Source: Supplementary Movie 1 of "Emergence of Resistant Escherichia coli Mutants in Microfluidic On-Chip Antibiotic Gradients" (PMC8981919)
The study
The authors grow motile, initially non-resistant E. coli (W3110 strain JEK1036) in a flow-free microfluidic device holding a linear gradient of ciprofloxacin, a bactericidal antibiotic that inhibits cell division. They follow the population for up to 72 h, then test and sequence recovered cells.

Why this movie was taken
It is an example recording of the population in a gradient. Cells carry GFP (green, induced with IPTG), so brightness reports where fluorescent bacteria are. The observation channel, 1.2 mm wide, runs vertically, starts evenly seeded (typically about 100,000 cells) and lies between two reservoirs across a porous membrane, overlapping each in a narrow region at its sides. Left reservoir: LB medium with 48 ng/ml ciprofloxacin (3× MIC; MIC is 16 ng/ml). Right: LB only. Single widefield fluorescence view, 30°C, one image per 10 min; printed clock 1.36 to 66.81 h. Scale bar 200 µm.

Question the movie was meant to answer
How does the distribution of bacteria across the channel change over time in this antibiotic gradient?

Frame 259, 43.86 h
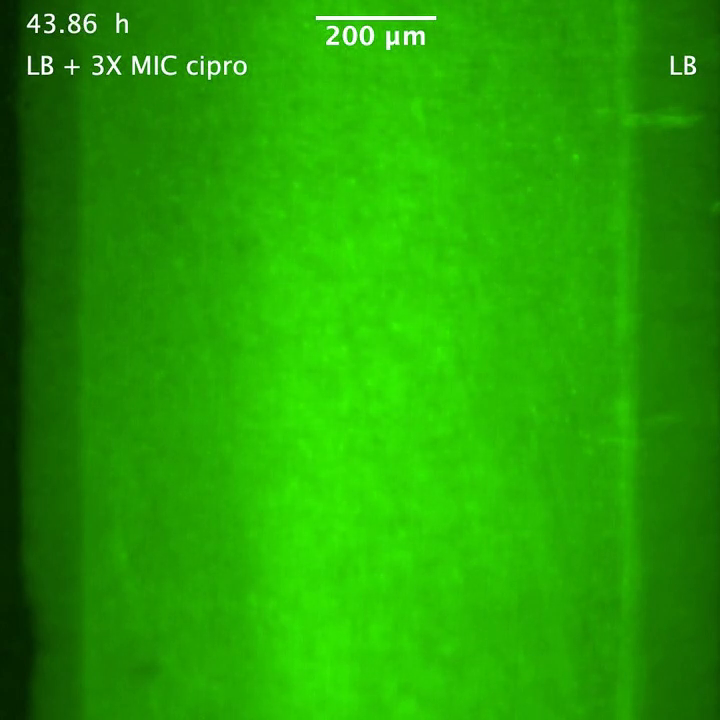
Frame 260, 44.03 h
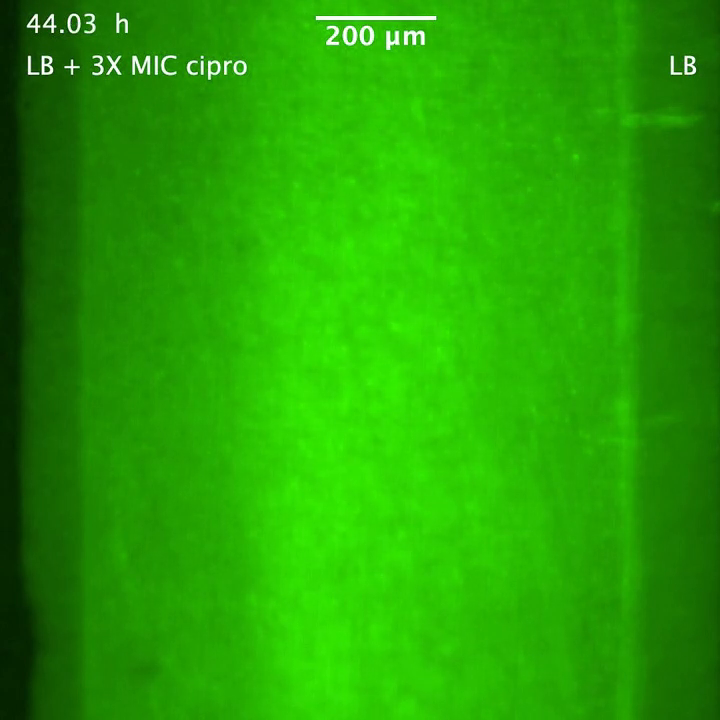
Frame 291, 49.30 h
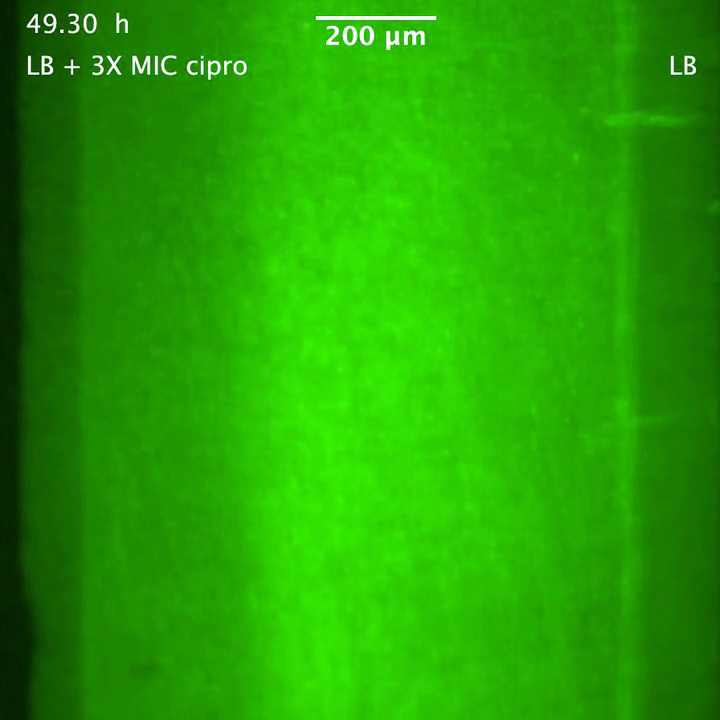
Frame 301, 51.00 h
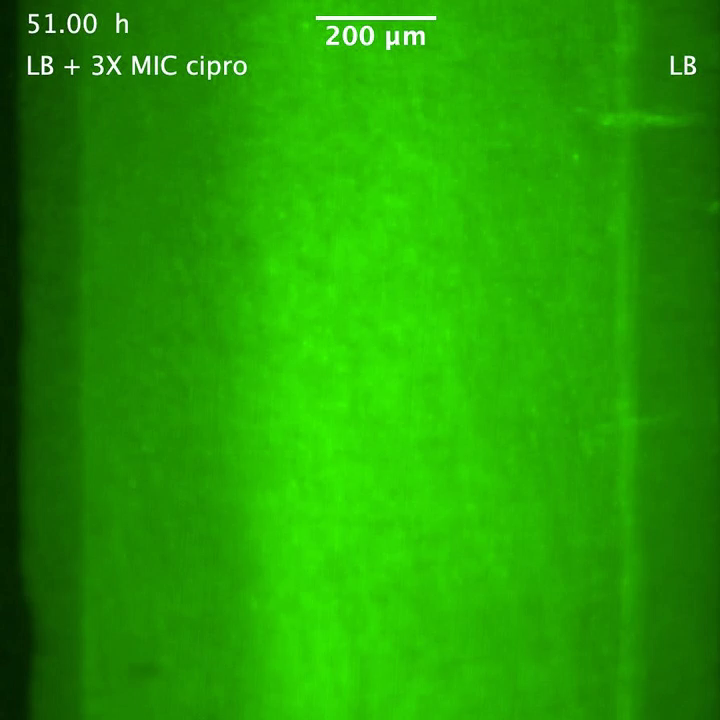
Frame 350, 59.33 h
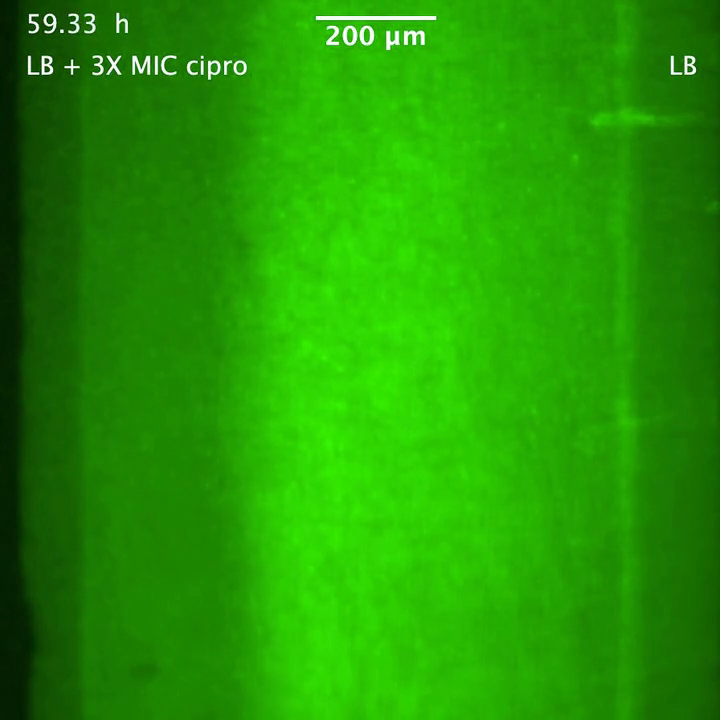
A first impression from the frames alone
A border inherited from a tilted front later becomes straight, sharp and stationary. Seen: while it forms, the inner edge of the dim zone is tilted and lobed like the front. It nearly stops by about 25 h. From about 44 h it sharpens, and by 57-67 h it runs almost straight along the channel as the drug side dims by about a fifth and the band barely changes. Inference: losing the front's shape suggests that a local field set by the device, such as drug dose, takes over from growth history. That is what a dose threshold for slow killing or lysis would produce. A nutrient, oxygen or inducer field with the same symmetry could also straighten it.

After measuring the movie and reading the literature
Straight fluorescence border emerges within a bacterial biofilm
In one of two movies, a slanted brightness step inside a bacterial mass in an antibiotic gradient became sharper, straighter and nearly fixed while the mass itself hardly moved; the cause was not tested.

What cannot be tested comes first. No viability stain, no independent change of drug or nutrient, and no replicate with this pattern is available, so cause and cell death stay open. The finding is one border in one of two movies.

By about a day the green E. coli mass has crossed from the drug-free side to the ciprofloxacin side. A bright middle then grades into a dimmer zone toward the drug. The border between them changes. A fixed-intensity contour is tilted by about 80 px over 600 px at 30 h, 67 px at 34 h and 9 px at 44 h, and is nearly straight by 49 h. Five of five contour definitions that could be followed to the end lose their tilt. The step becomes three times steeper from 30 to 67 h, while its centre stays at about 415-431 µm. Straightening thus starts near 34 h, before most of the dimming, and fixed-level contours retreat by up to 94 µm.

Some measurements go the other way. A row-wise half-level contour is nearly straight from 20 h, one contour is irregular at 49-52 h, and faint lobes of the old front survive to the end.

The mass did not slide into line: its texture moves only a few pixels after 34 h and under 2 px after 44 h, and the same tracker recovers a synthetic shift. Instead, from 44 h fluorescence falls in a pattern almost parallel to the channel (2 of 5 intervals; earlier ones are too noisy). A focus change at about 49 h does not set the trend. A reservoir-aligned field is the likeliest inference.

That this field is drug dose is not shown. Loss is largest beside the border (24%), less nearer the drug (16%), almost nil in mid-channel and about 8% near the LB side. I favour, modestly, cells needing both nutrient and drug to lose fluorescence. A plain dose threshold also fits, as does a nutrient, oxygen or inducer effect: the no-drug kymograph has weak late steps and resistant mutants form mid-channel steps.

Video_2 does not repeat it: no straight border, and its drug side brightens. It was later, rugged and disturbed.

The paper appears to plot the border in Supplementary Figure 1B but never describes it, and an averaged kymograph hides the straightening. The nearest work shows sharp, nutrient-limited death fronts in E. coli (PMC13066622); nutrient also makes growth borders. What remains new is small: a near-stationary, straightening step in one ciprofloxacin experiment. A dead-cell stain across the border, with drug and nutrient varied independently, would decide.

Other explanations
1. Pure ciprofloxacin dose threshold (first reader), 0.2. For: orientation; x=256 is about 423 µm, roughly 2x MIC read by eye from Figure 1C. Against: fractional loss is largest at the border (-24%) and smaller toward the drug (-16%), though a common dim floor would allow it; steps without drug or in resistant cells. Whether position follows concentration is untested.
2. Nutrient, oxygen or inducer field without drug killing, 0.2. For: the no-drug kymograph shows faint, late, roughly mirrored steps after about 48 h, the left one creeping from about 250 to 350 µm with the reservoir side dimmer (by eye); resistant-mutant kymographs at 3x and 6x MIC show strong mid-channel steps. GFP-type proteins need oxygen, shown in E. coli biofilm (PMC11936032). Against: simple anoxia should darken the middle, which is brightest here; control steps are weak and their straightness cannot be seen in a kymograph.
3. Inherited pattern persisting, 0.08. For: residual lobes and the half-level contour, which is nearly straight from 20 h. Against: five contour definitions lose tilt, and the late loss field is straight.
4. Sliding or thinning, 0.04. Against: displacement too small. Thickness is not measurable in widefield.
5. Bleaching, focus, drift or display, 0.05. Against: loss is spatially structured and the 49.3 h event does not set the trend. Display gamma is unknown, so percentages are approximate.
6. Mutant replacement, 0.03. Figure 4A has a stationary ancestor/mutant border near 430 µm at 2x MIC. Against: no invading patch or new texture seen.

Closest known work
Nearest: PMC13066622 (opened by passages). E. coli with GFP and PI in hydrogel; nutrient supply limits a remarkably sharp antibiotic death front. Same: reservoir-fed, structured E. coli, sharp edge in GFP. Differs: fosfomycin as the main drug, a travelling front, death stained directly. Left as new: a nearly stationary step late in a ciprofloxacin-grown mass, and its loss of tilt, in one movie.
PMC9093743 (opened by passages): nutrient depletion makes a boundary about 25 µm wide between growing and dormant E. coli without drug. Differs: small one-sided trap, tetracycline, no late GFP loss in the passages read.
PMC9734745 (opened by passages): P. aeruginosa thick biofilm ends near the 1x MIC ciprofloxacin isocontour. Differs: species, flow, an outer growth edge.
PMC9927147 (opened by passages): stationary-phase E. coli in ciprofloxacin lyse at MIC and shift to membrane disruption above. No spatial pattern.
PMC11936032 (opened by passages): oxygen and glucose gradients zone fluorescence and growth in E. coli biofilm.
PMC13690616 (opened by passages): motile E. coli in 3D antibiotic gradients, cites the source; passages read show no such border.
PMC8981919 (source, opened): plots the border in Supplementary Figure 1B without comment.

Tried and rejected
Per-row steepest-gradient tracking was noisy before 44 h (sd 15-22 px), so fixed-level contours were used. Contours at 180-185 failed late (sd about 100 px) because they enter the band; 175 fails from 55 h. The row-wise half-level contour shows little tilt throughout; its level adapts to each row, which may hide tilt, but it is reported as evidence against. Mean-of-x=256 contours at 49-52 h were irregular. Texture contrast and lagged correlation dipped on the drug side, but lower contrast alone could explain that, so they are not used as evidence of death. Automatic scale-bar detection caught other overlay text; scale comes from the thumbnail bar. Ten searches found no direct report of this border.

